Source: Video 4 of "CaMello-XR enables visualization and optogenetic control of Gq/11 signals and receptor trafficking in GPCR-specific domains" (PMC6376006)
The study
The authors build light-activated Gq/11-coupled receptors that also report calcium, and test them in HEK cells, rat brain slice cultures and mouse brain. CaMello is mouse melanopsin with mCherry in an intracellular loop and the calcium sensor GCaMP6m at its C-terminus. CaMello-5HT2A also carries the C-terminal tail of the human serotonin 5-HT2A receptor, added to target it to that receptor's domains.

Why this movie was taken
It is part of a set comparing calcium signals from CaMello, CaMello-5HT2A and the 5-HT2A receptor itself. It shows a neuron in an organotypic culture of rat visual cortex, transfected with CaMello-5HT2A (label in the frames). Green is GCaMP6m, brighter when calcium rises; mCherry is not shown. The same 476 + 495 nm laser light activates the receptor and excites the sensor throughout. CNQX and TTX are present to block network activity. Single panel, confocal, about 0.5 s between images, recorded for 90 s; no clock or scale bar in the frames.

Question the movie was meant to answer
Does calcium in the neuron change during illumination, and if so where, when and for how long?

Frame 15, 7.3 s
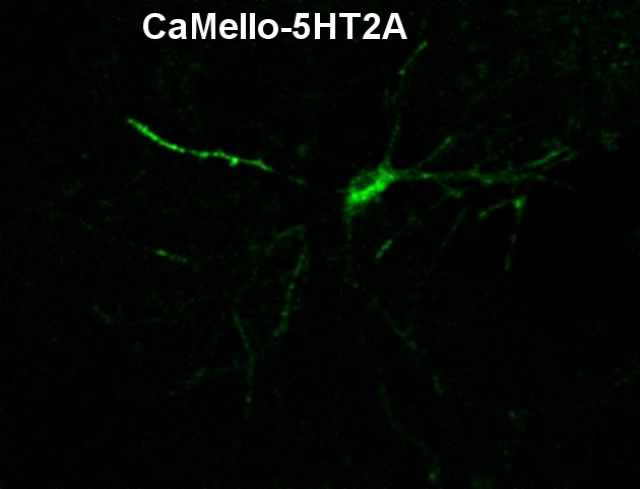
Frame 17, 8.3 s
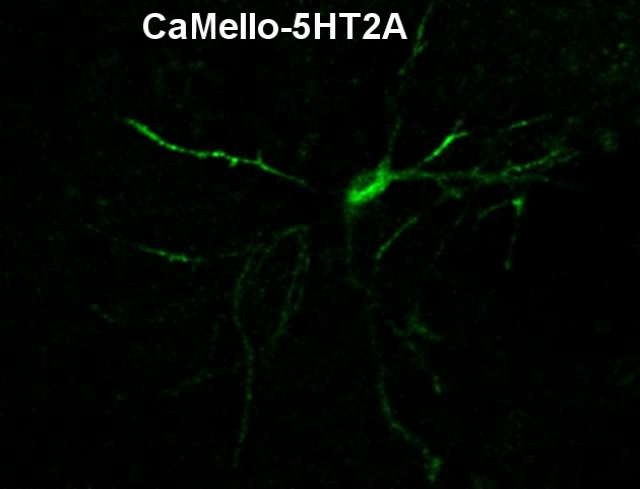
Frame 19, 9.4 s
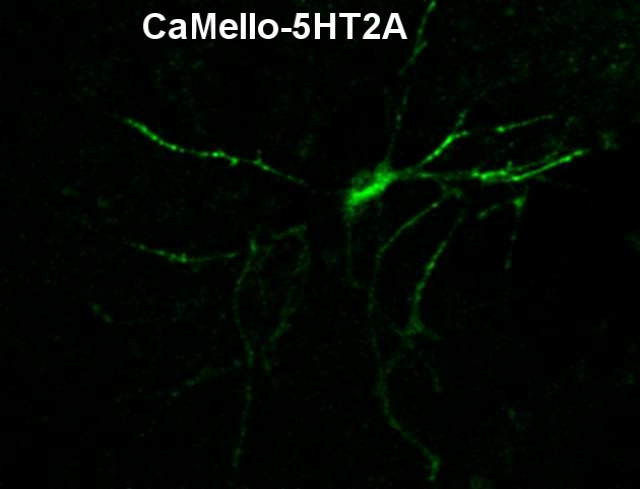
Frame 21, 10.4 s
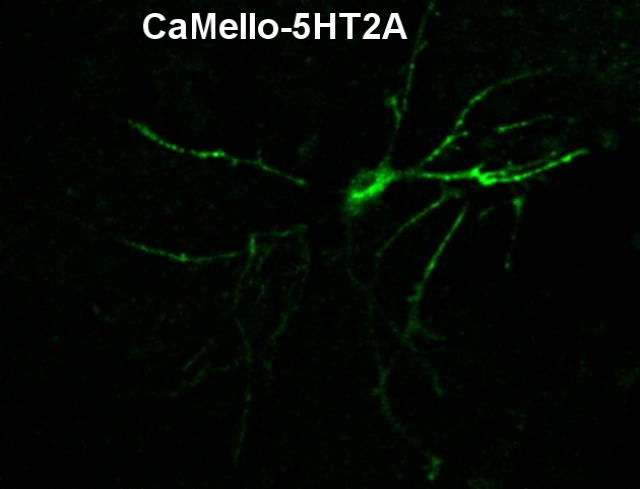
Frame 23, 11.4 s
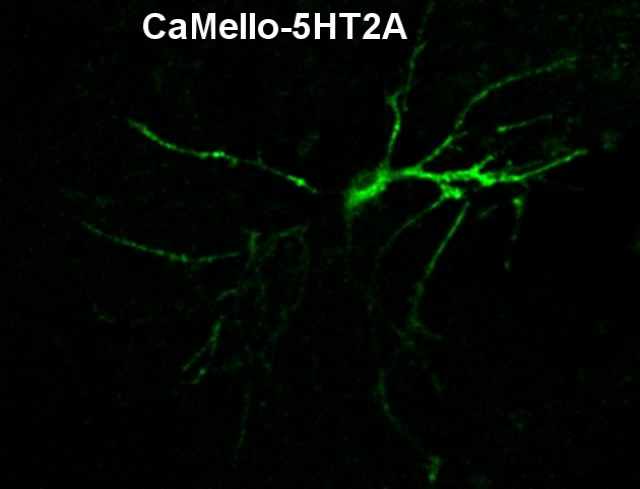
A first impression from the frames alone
Calcium waves start in outer thin dendrites at several sites, run mainly toward the soma and largely fail there. Seen: the rise starts far out on thin dendrites from 4.7 s and fronts run inward at about a soma length per second. The thick dendrite fills only after a daughter carries the wave into its fork, and the main soma stays level. Known: in hippocampal pyramidal cells, Gq-linked waves are reported to start at apical branch points and to fail at the soma (PMC6394607). Here the starting sites lie further out. Inference: receptor spread over the thin dendrites, perhaps helped by the 5-HT2A tail, together with high membrane area per volume, moves ignition outward. The tail's role is untested, because the comparison with CaMello is one cell each.

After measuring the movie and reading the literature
Dendrite calcium waves run both ways, half-enter soma
In one cultured brain neuron carrying a light-activated receptor, calcium waves start at many separate spots on thin branches and run both toward and away from the cell body, where some stop and some enter one edge; the source paper already reports the scattered starts and the spread toward the cell body.

The claim about cause cannot be tested here: there is no IP3-receptor block, separate cytosolic dye or second CaMello-5HT2A neuron movie. What follows describes one cell.

Light produces real travelling calcium waves. The recording is stable and the soma is not clipped. The first rise is on the upper dendrite at 4.7 s, followed by spots on several thin branches over the next seconds. Dendrite stems gain three to four times their baseline. Fronts typically move at 22-65 px/s, about 13-40 um/s with the paper's scale bar. The thick trunk fills inward after its daughters.

Two parts of the first reading do not hold. The waves are not mainly inward: 10 of 21 measured segments ran inward and 11 outward, and median onset does not change with distance from the soma, although the very earliest sites lie about a second ahead further out. And the soma is not level everywhere. Of four arms traceable to its edge, the trunk and upper dendrite stop there, while two reach the lower-left pole, which more than doubles at 16.6 s; they converge, so this may be one entry. Two of eight rim sectors respond, and the core shows nothing above a 6.5% limit.

The CaMello neuron differs: dendrites beside the soma rise first, the soma follows within half a second, and the signal persists. The 5-HT2A receptor neuron shows brief local events and a flat, partly saturated soma. One movie per construct cannot credit the tail.

The likeliest cause is store release in thin branches that cross threshold independently. PLC dependence is the paper's result; IP3 receptors and a soma sink are inference. The silent soma core is less secure. The paper's own sections show this construct mostly inside the soma rather than at its membrane, so weak local drive or masking by internal protein could contribute, and blocking internalization makes the response global. Expression is still highest near the soma (Fig. 3e), which speaks against receptor spread alone.

The paper already says that these puffs and waves are randomly distributed, act independently by dendrite, and often spread from distal dendrites to the soma, and it plots three neurites of this cell. With endogenous receptors it also shows local events. Failure at the soma is known for hippocampal waves (PMC6394607). What I did not find reported is the outward half of the spread, the speeds, and the one-sided soma entry: modest refinements from a single cell.

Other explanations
1. Masking: bright internal soma protein hides a small rise. For: in Supp. Fig. 3 CaMello-5HT2A in the soma is mostly cytoplasmic, membrane/cytoplasm ratio about 0.55 versus about 1.0 for CaMello; soma F0 is about 140 and the trunk signal is lost exactly where F0 climbs. Against: this sensor should face the cytosol (inference), the left pole rises by 85 counts, and the CaMello soma rises 54-78. About 45% as a contributor, 15% as the whole story.
2. Weak or internalizing surface drive leaves release patchy. For: Dynasore makes the response global and sustained, soma included (Supp. Fig. 5); same Supp. Fig. 3 data. Compatible with the main explanation; about 50% as a contributor.
3. Cell-to-cell difference rather than the tail: cannot be excluded, one movie per construct.
4. Voltage-gated calcium spikes: too slow and branch-confined; <5%.
5. Focus, scan or compression artefact: <2% for the waves. Out-of-plane stems do limit what can be said where branch A and the left stem join the soma.

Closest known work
Nearest: PMC6376006 (source; opened, passages): same cell, scattered puffs/waves, independent dendrites, distal-to-soma spread.
PMC6394607 (opened, passages): review; synaptically activated waves in hippocampal pyramidal neurons start at oblique branch points on the apical trunk and do not invade the soma, explained as a sink with low surface-to-volume ratio. Same: store-release waves, loss at the soma. Differs: local synaptic input, hippocampus; here whole-field light, cortical culture, starts along thin branches, partial entry.
PMC6045568 (search listing only): model of dendritic calcium waves via ryanodine receptors.
PMC4107854 (search listing only): modelled Purkinje dendritic calcium depends on diameter; not IP3 waves.
Left as new, in one cell: outward runs as common as inward, speeds, and soma entry at one pole only.

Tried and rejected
Whole-tree outside-in sweep: rejected, median onset flat with distance. Level soma: rejected for 2 of 8 rim sectors, kept for the core. Drift and saturation: rejected. Automatic focus count of 22: not trusted, crossings split foci. Kymograph stretches that jump between crossing branches (C at s>120, D at s 130-220): not used for speed; short segments, such as A 180-215 outward, are weak (rho -0.63). Ten literature searches found no closer experimental paper in the open collection; classic papers may lie outside it.

